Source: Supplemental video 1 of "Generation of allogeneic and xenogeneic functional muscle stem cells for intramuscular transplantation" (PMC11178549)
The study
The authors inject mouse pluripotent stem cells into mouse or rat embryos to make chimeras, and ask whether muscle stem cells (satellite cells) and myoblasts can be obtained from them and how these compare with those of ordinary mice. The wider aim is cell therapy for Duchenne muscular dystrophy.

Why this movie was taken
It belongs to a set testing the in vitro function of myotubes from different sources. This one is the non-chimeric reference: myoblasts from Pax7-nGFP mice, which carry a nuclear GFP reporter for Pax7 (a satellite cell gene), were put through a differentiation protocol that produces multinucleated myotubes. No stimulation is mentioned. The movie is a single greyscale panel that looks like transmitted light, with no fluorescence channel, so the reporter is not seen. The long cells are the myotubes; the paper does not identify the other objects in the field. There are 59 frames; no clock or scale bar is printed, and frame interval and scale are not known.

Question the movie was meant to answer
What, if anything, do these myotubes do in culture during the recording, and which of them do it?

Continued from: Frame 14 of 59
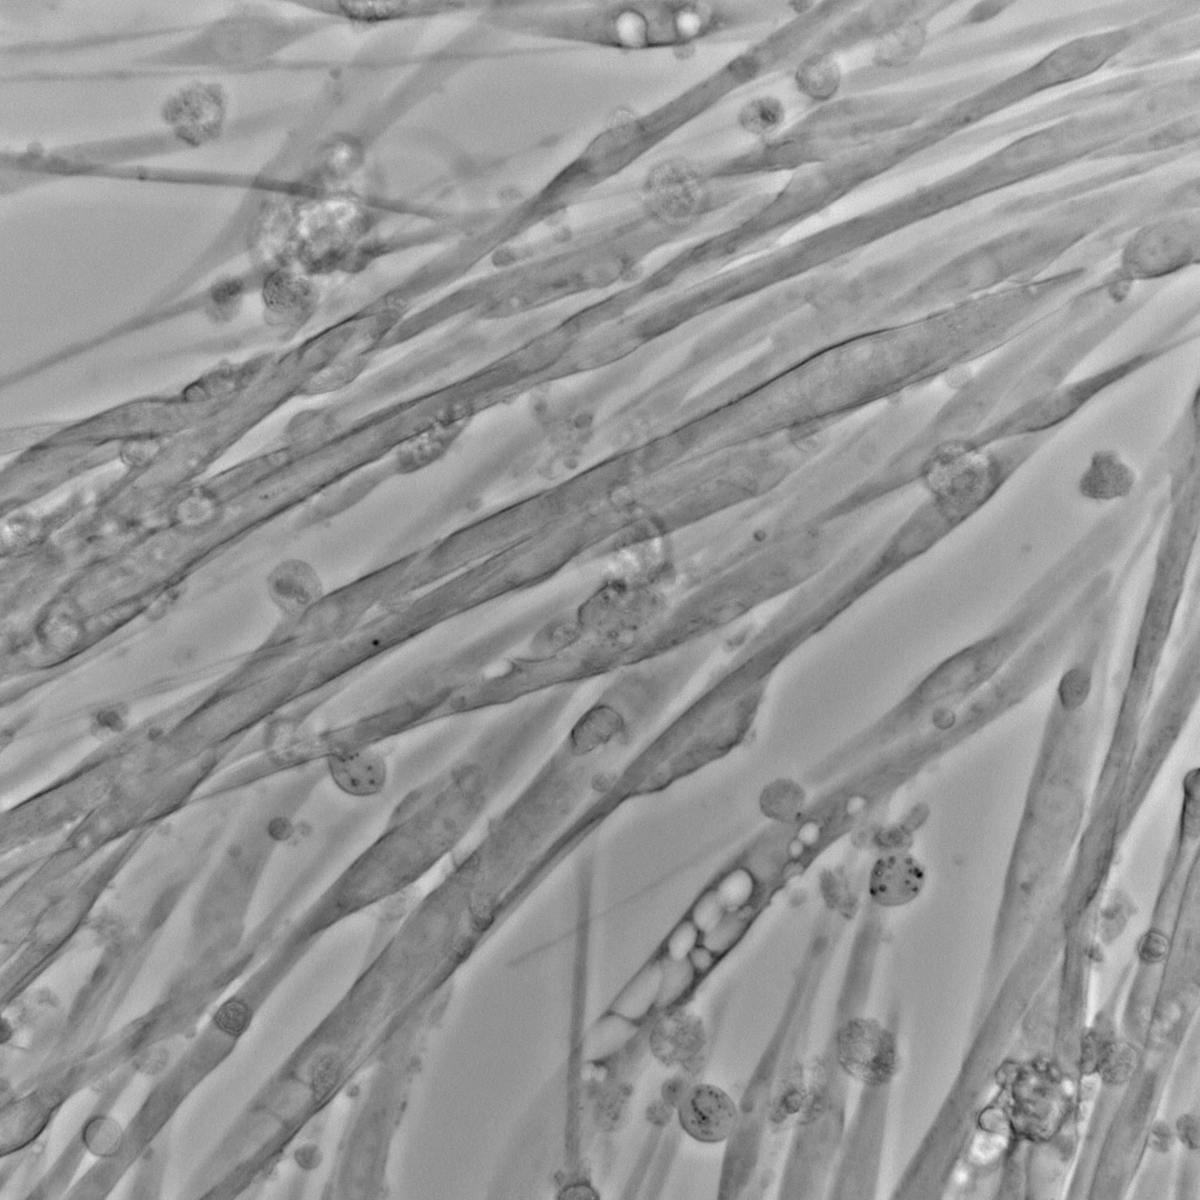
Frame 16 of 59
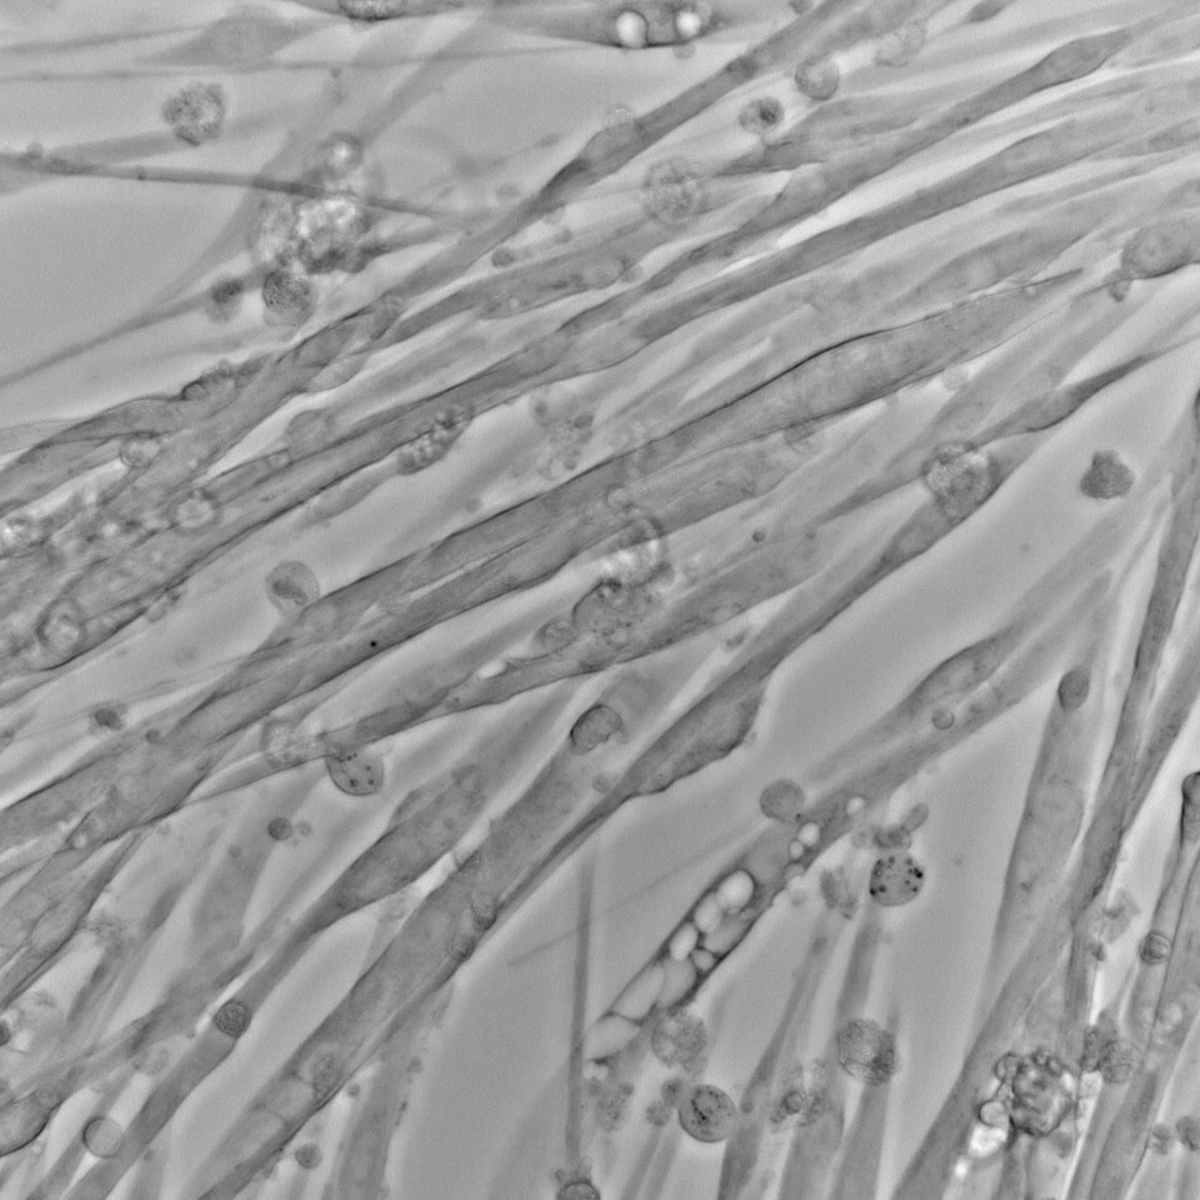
The central and steep myotubes twitch together again, this time almost without the upper-left strand. Most cells rest at frame 15. At frame 16 the central speck and rounded body, and by more the lobed body on the strand below, slide toward their left-hand ends. The strand carrying the granular cell shifts toward them. Beyond the vacuolated cell, the steep crossing bends away from the round-capped myotube and the granular cluster rises toward it by about an eighth of a myotube width, as at frame 13.

The body over the upper strands lies only slightly toward its left-hand end in both frames, about a third of its earlier excursion, so that strand is not making a full pull here.

The central and steep groups are separated by the open gap and by debris that does not move, yet they have now pulled in the same frame three times, at 10, 13 and 16. A single long or branched syncytium, or electrical coupling between incompletely fused cells as described in rat cultures (PMC5095645), could link them; direct towing across the gap is less likely. The vacuolated cell and the round-capped tip follow by a very small amount.

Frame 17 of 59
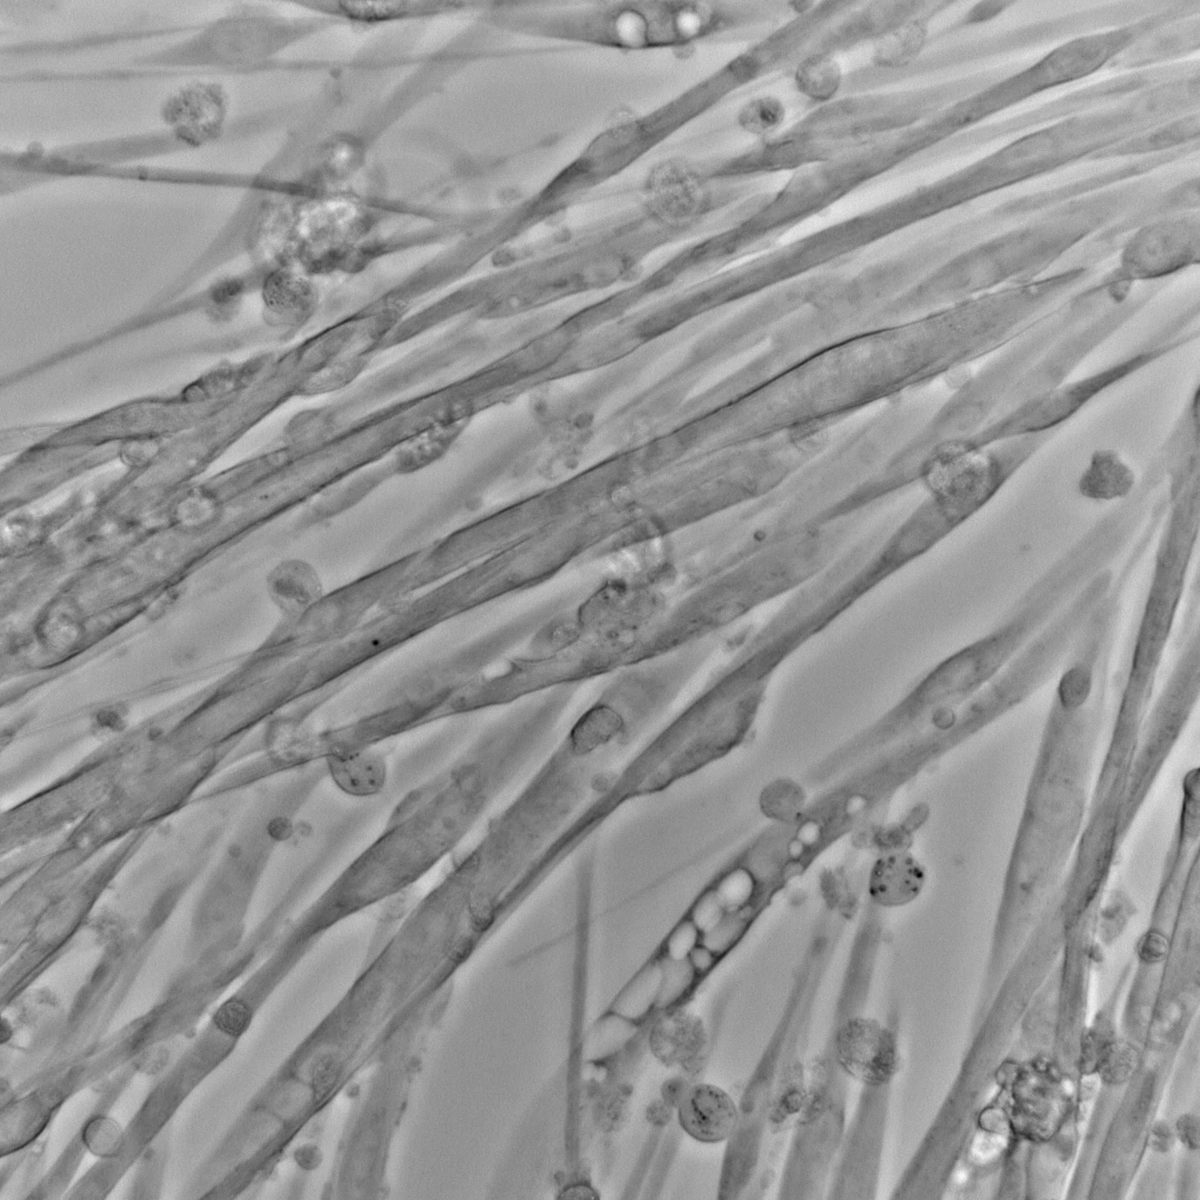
The central and steep myotubes relax together from the pull of frame 16. Beyond the vacuolated cell, the crossing swings back toward the round-capped myotube, the slit below it returns to its resting shape, and the granular cluster falls back, ending only slightly short of its resting place. The speck and the rounded body on the central myotubes, and the lobed body below them, slide toward their right-hand ends by the same small fraction of a myotube width that they had moved the other way.

The steep strands are therefore not continuing a pull while the central ones reverse; both groups are in the same phase of one cycle. Relaxing actomyosin and recoil of the strands on their adhesions explain the return.

The upper-left strand also gives up its slight leftward offset, so every group now lies near rest. Its weak part in this cycle still sets it apart: it can pull alone, as at frames 1 to 7, or stay nearly quiet while the others twitch. At least two separate sources of force are therefore likely. The vacuolated cell and the round-capped tip return with the steep group.

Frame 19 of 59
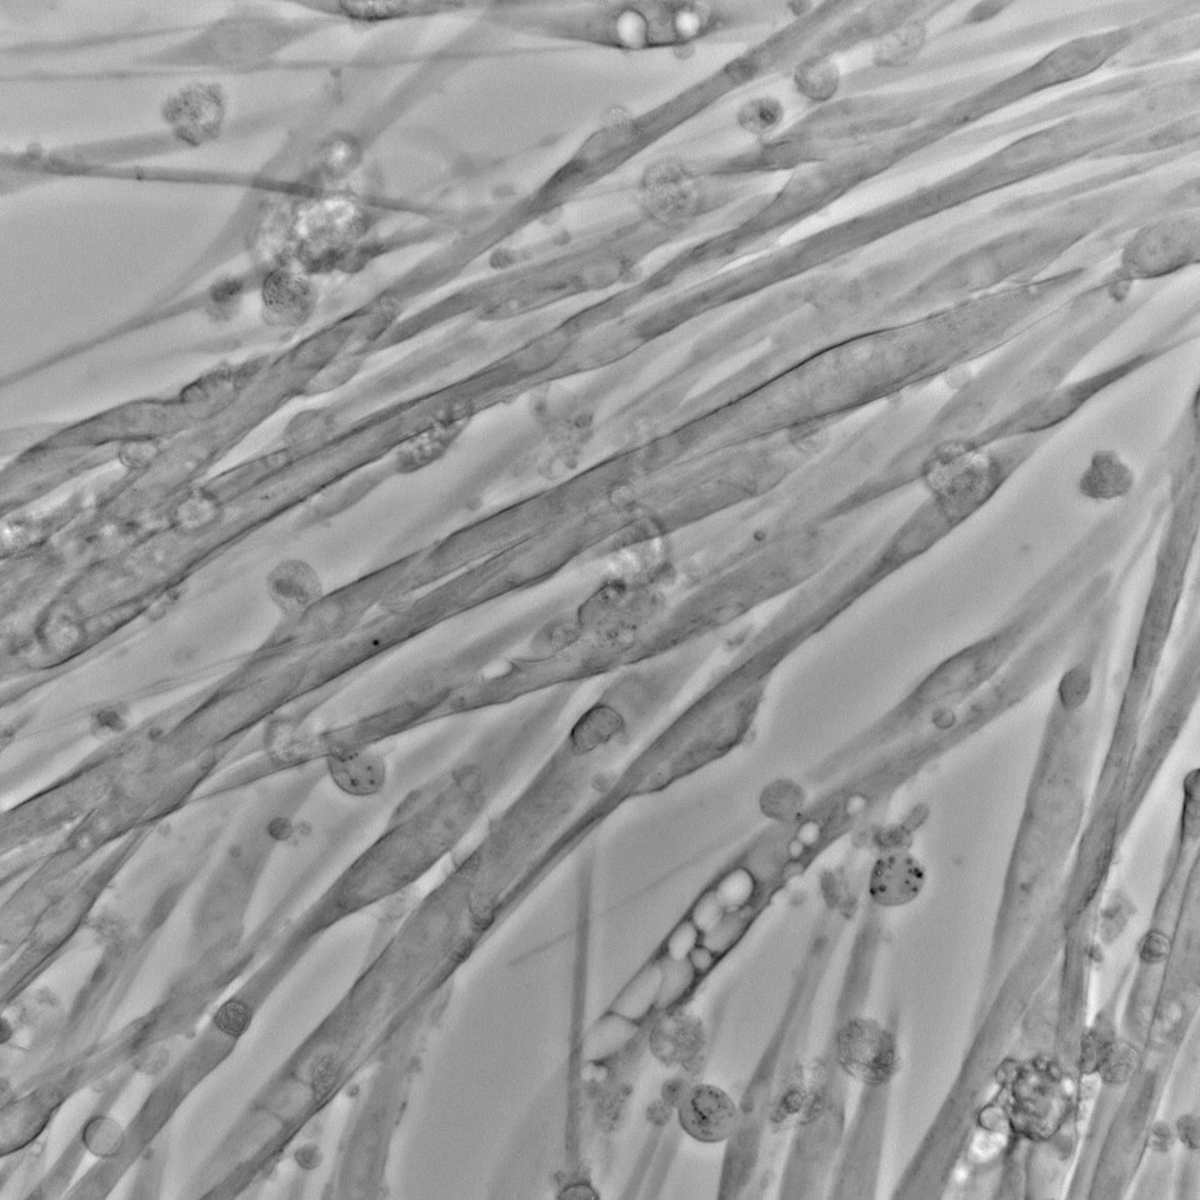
The two sources now separate cleanly. At frame 18 the central myotubes, the strand below them and the steep myotubes beyond the vacuolated cell pull together: the speck and the lobed body slide toward their left-hand ends, the steep crossing bends and the granular cluster rises toward it. The body over the upper strands stays at rest in that frame. At frame 19 the order is reversed: the central and steep strands have relaxed, with only the cluster still returning, and the upper-left strand draws back toward its left-hand end by almost a twelfth of a myotube width.

Each group thus makes a full pull while the other rests or recoils, so neither can simply be towing the other, and a single pacemaker driving all the myotubes in step is unlikely. Separate syncytia firing on their own schedules would explain this, although calcium and voltage are not recorded. Within the first group, the central and steep strands have again moved in the same frame, which keeps coupling between them likely.

The granular cell follows the central and steep group, not the upper-left strand beside it. The vacuolated cell shifts very slightly at frame 18 and returns.

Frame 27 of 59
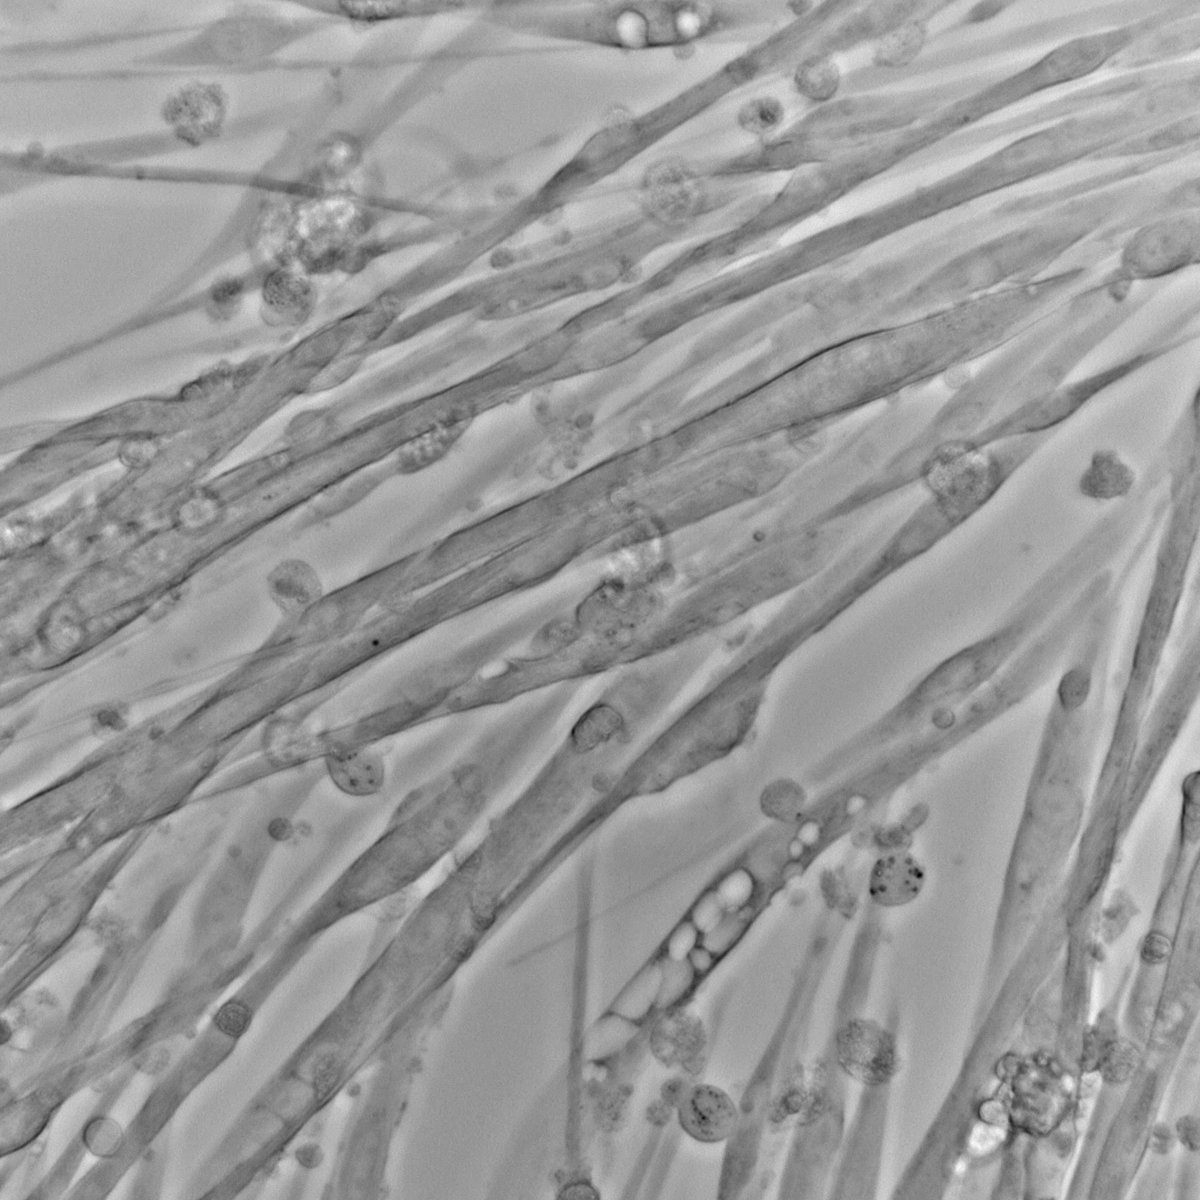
The myotubes keep twitching, with only a short lull. At frame 20 the steep strands beyond the vacuolated cell pull strongly: the granular cluster rises about a seventh of a myotube width toward the crossing, and the strand below the central myotubes slides toward its left-hand end. All groups rest at frame 21. At frame 22 every group pulls, including the upper-left strand. From frame 23 to 26 the culture is nearly quiet. The steep group then moves again at frame 27, together with a clear leftward pull of the upper-left strand, while the central speck stays at rest.

The central myotubes move little at frame 20, when the cluster is at its highest, and not at all at frame 27, when the cluster is partly raised. They may have already relaxed while the cluster is still returning, so the two sites may take part in one twitch with different timing.

The partial displacement of the cluster at frames 25 and 26, after rest at 24, may be the end of a twitch that fell between frames. The lull is therefore not proof of silence. Positions between twitches repeat closely, which fits elastic return after actomyosin relaxes and not migration or lasting contracture.

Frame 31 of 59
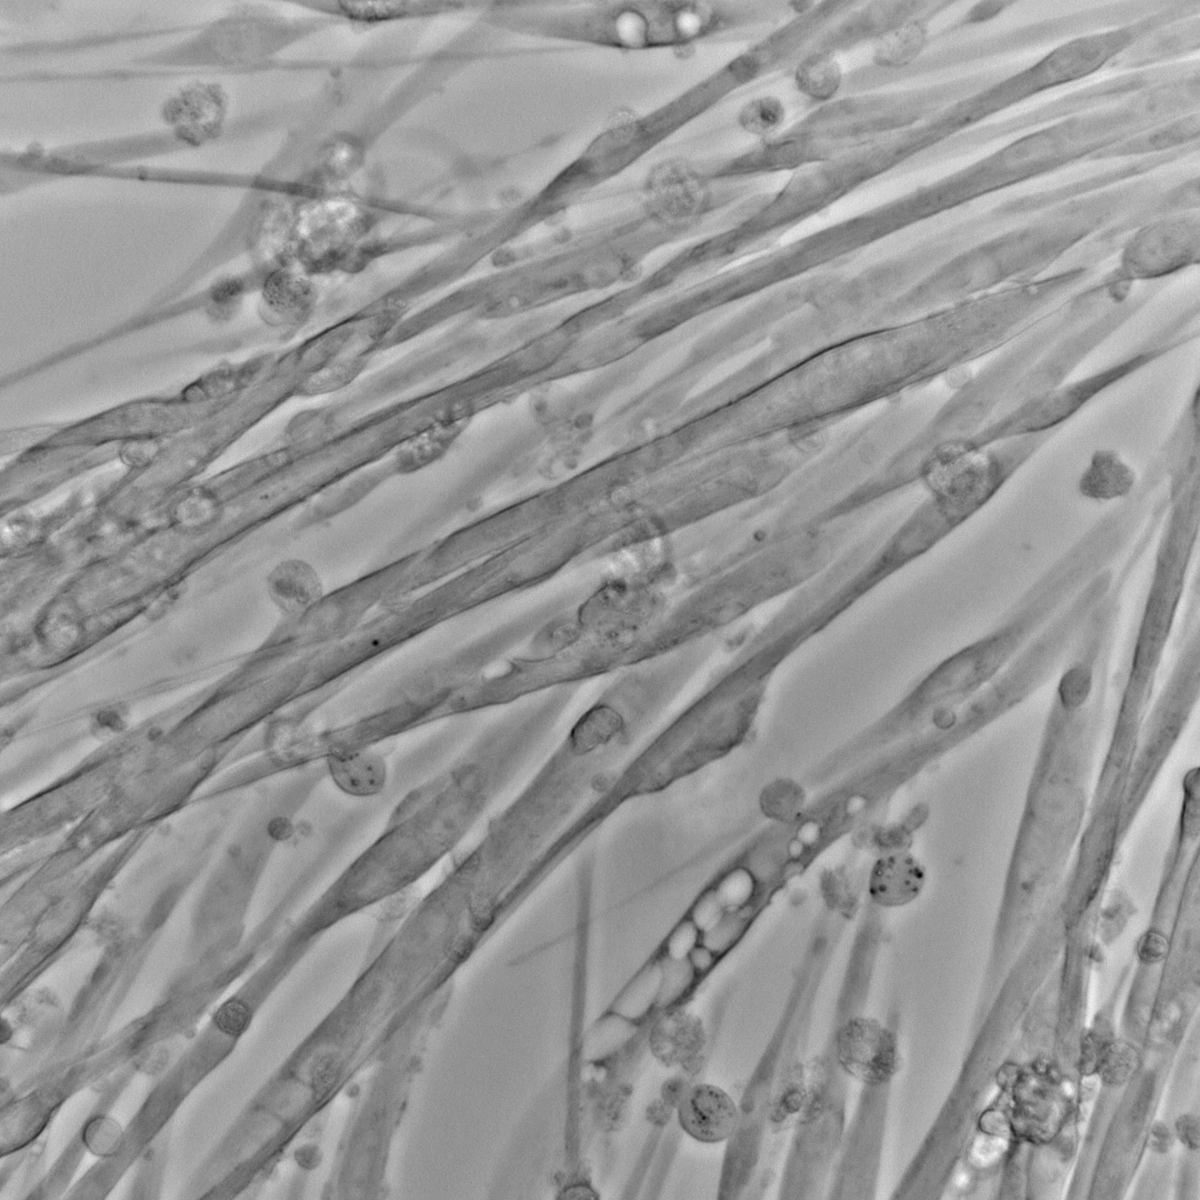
The upper-left strand makes one clear pull, at frame 30, between frames in which it rests. It has released the pull of frame 27 by frame 28, stays near rest at frame 29, draws toward its left-hand end by about a fourteenth of a myotube width at frame 30, and is back by frame 31. The changes of outline at frames 28 and 31 are therefore recoil after actomyosin relaxes, and the rounded bulge on its folded edge at frame 31 belongs to the relaxed shape.

The steep group beyond the vacuolated cell rests at frame 28, is moderately displaced at frames 29 and 30, and rests again at frame 31. In both middle frames the granular cluster sits toward the crossing, while the crossing itself is bent only a little and the central myotubes are at rest. As at frame 27, the cluster seems to be caught late in a twitch, after the other strands have largely relaxed. Two such frames in a row would fit two successive twitches seen at a similar phase, or one slow return.

The strand with the granular cell slides slightly toward its right-hand end in the same two frames, so it again follows the steep group and not its upper-left neighbour.

